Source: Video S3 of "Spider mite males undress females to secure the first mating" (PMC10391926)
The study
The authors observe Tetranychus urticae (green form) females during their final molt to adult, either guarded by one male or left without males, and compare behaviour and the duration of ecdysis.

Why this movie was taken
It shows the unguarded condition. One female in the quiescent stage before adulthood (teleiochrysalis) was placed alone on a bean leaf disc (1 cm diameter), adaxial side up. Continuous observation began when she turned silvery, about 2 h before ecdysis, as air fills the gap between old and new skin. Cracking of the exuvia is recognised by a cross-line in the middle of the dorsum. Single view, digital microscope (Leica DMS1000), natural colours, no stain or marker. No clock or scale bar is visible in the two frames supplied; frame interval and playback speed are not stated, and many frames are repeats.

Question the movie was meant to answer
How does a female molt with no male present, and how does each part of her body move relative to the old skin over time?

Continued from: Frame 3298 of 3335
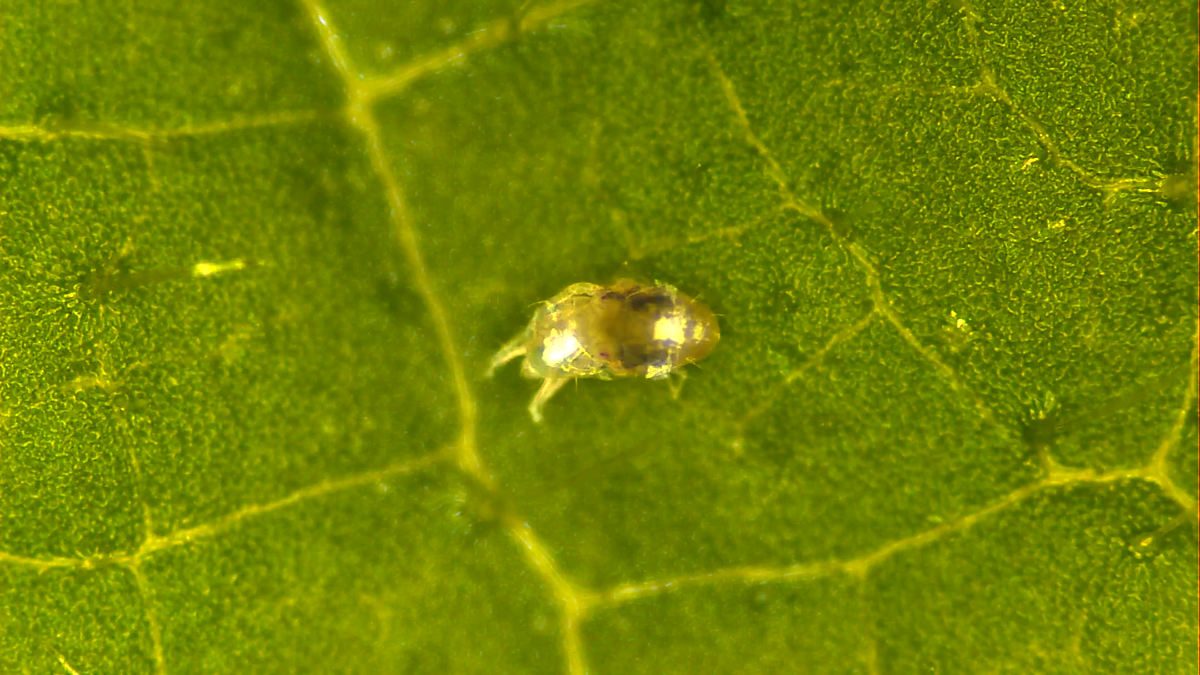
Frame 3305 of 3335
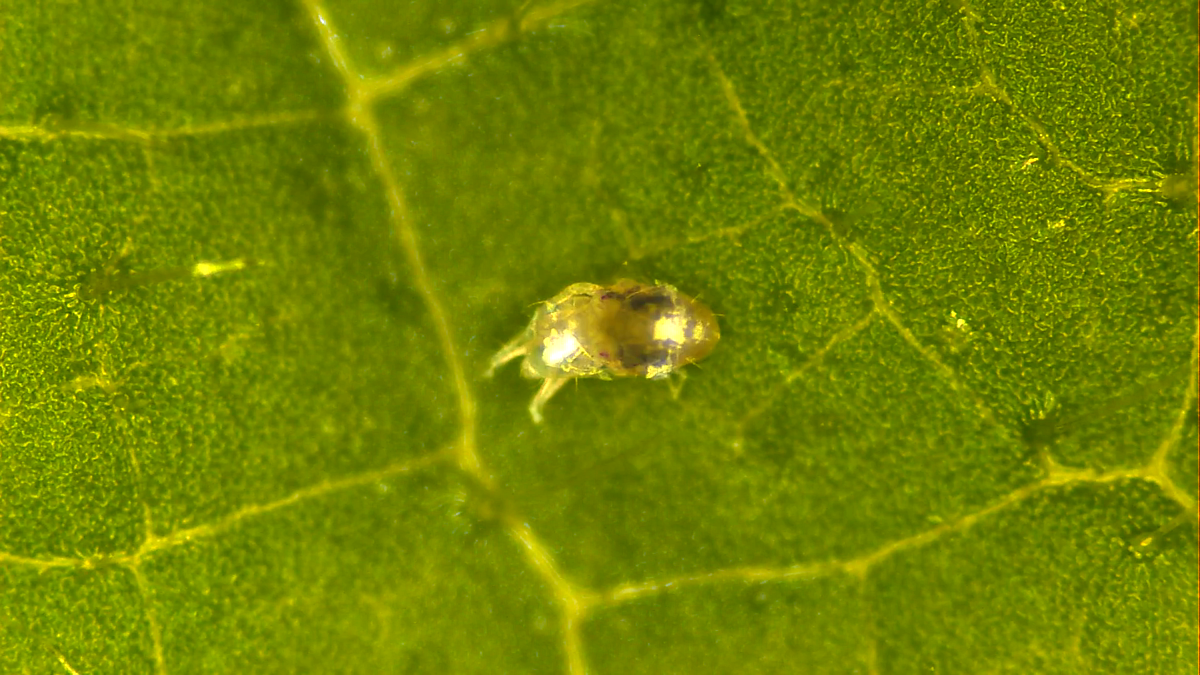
The female shows no visible change over these few frames of the replay: her eyes, gut patches, hind tip, foreleg sheaths and rear leg sheath all hold their places, and the front glare varies only trivially. The pose is the one she held shortly after the movie began, so this adds no new stage. It was a nearly still phase well before her first leg release. Such pauses could be when she builds hemolymph pressure or holds a muscle contraction against the shell, but a rest, or simply too short an interval, would look the same.

Smooth amber back is already exposed around and between her eyes, at the shell's rear edge, so it is probably mainly her front legs and mouthpart region that are still enclosed. Her hindbody still fills the silvery rear skin, consistent with the front half being shed first.

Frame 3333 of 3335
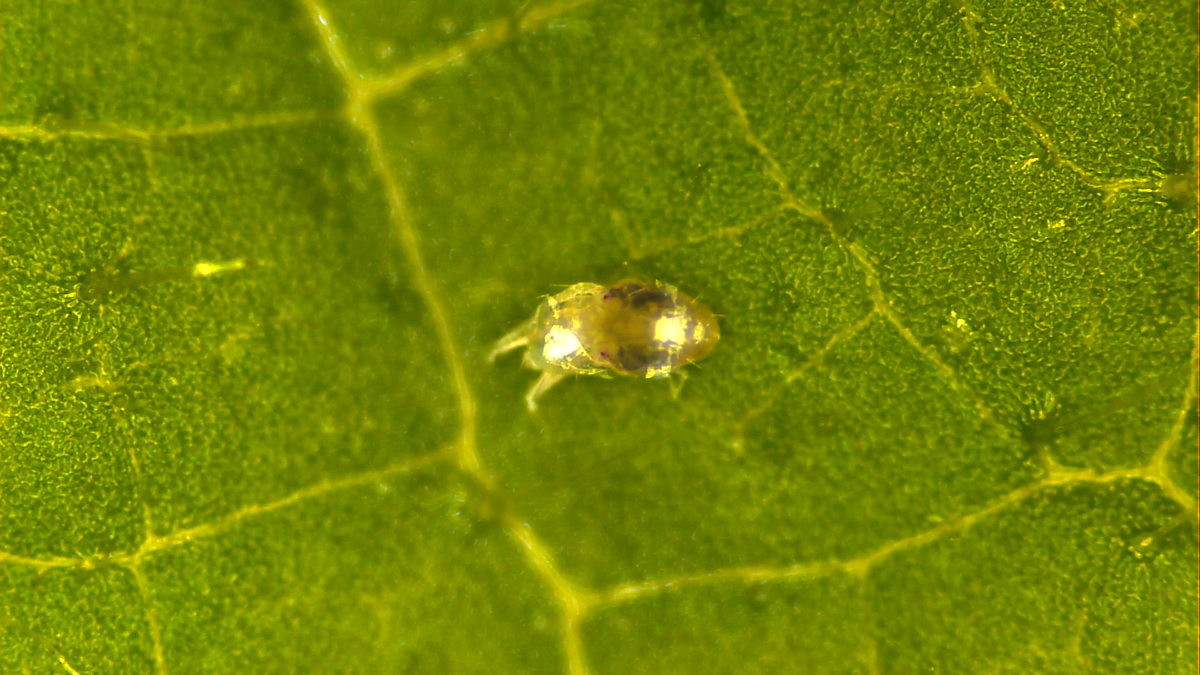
The female does not make a real move here: the replay itself jumps ahead, from one nearly still moment early in the molt to another somewhat later. The paired foreleg sheaths and the separate left leg sheath appear to snap together toward her right, and the smooth amber back around and ahead of her eyes looks broader. In the first showing the same shift built up gradually over about two hundred frames, as the front shell slowly turned toward her right on an anchored body. The abruptness therefore comes from the edit and says nothing about how fast she can push.

On either side of the jump she holds almost still, with her hind tip and rear leg sheath in the same places. The comparison does show what that slow early phase achieved: the shell turned a little while eyes and hindbody stayed put, as expected if she flexes her still-enclosed legs against it. No leg is out and the hind sheen persists, so the replay adds nothing about how she finishes shedding the rear skin.

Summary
The female sheds her last juvenile skin front half first, then draws her hindbody forward out of the rear half. Her new cuticle is already formed beneath the old one, and air between the two gives the silvery sheen. Muscle contraction and hemolymph pressure probably drive her movements, but neither is visible.

At frame 1 her mid-back already looks parted. Up to about frame 780 the front shell turns toward her right and slides slightly forward; it then swings back, and by about frame 940 it is almost where it began, more wrinkled. From about frame 1300 the smooth zone of probable new cuticle widens again. Right leg II comes free between frames 1507 and 1525, right leg I between 2335 and 2347, and left leg II probably by 2371–2383, when its tip shows beyond the shell. Left leg I springs out between 2503 and 2509. The empty shell rolls aside (about 2660–2720), she pivots away from it, and from about frame 2990 to the cut near 3298 her hindbody advances while the rear skin stays put. The last frames replay two short pieces from the start of the movie (about frames 37–49 and 259–271); the jump between them is an edit. Real elapsed time is unknown.

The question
The movie answers partly. Without a male, this female freed her front half unaided. The front shell rocked to her right and back by about 0.7 of the distance between her eyes, while her eyes shifted little and her hind tip stayed fixed. Her front legs came out one at a time, right pair before left, leg II before leg I on each side. Then her left gut patch moved forward by nearly the distance between her eyes, while the hind tip of the old skin moved by less than a tenth of that (2545–3295).

Three things remain open. The start of cracking is not clearly captured: the fine cross-line between her gut patches comes and goes several times and does not mark one event. Legs III and IV are never clearly seen free. Full release is not shown. With no time scale, the movie cannot give the duration of ecdysis or prove the male's effect.

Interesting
1. The order of shedding differs from the guarded females in the two companion movies. There, with a male at her rear, the hindbody is bare while the silvery front shell and foreleg sheaths are still on; here the front comes off first and the rear waits. The male's pull on the rear skin could reverse the order, and might shorten ecdysis by sparing her the slow freeing of the front legs before the rear. The contrast is clear but rests on three animals. Score which half frees first in many guarded and unguarded females, and in females whose male is removed at cracking.

2. Each clearly seen leg release was abrupt, within about 6–18 frames, but only the first followed a long, nearly still phase; the later ones came amid frequent leg movement. She may build strain until sheath friction gives way, with freed legs then helping. The release order is fairly certain, except for the exact moment of left leg II, which overlaps the rim. One animal shows no general bias in side. Time-stamped recording of many females would test both.

3. The rear skin and its leg sheath stayed in place while she pulled forward. Attachment to the leaf may supply the counterforce for shedding. The near-immobility is clear; attachment is a guess, as weight and friction might suffice. Compare ecdysis after gently detaching females or on slippery surfaces, and examine the contact by electron microscopy.

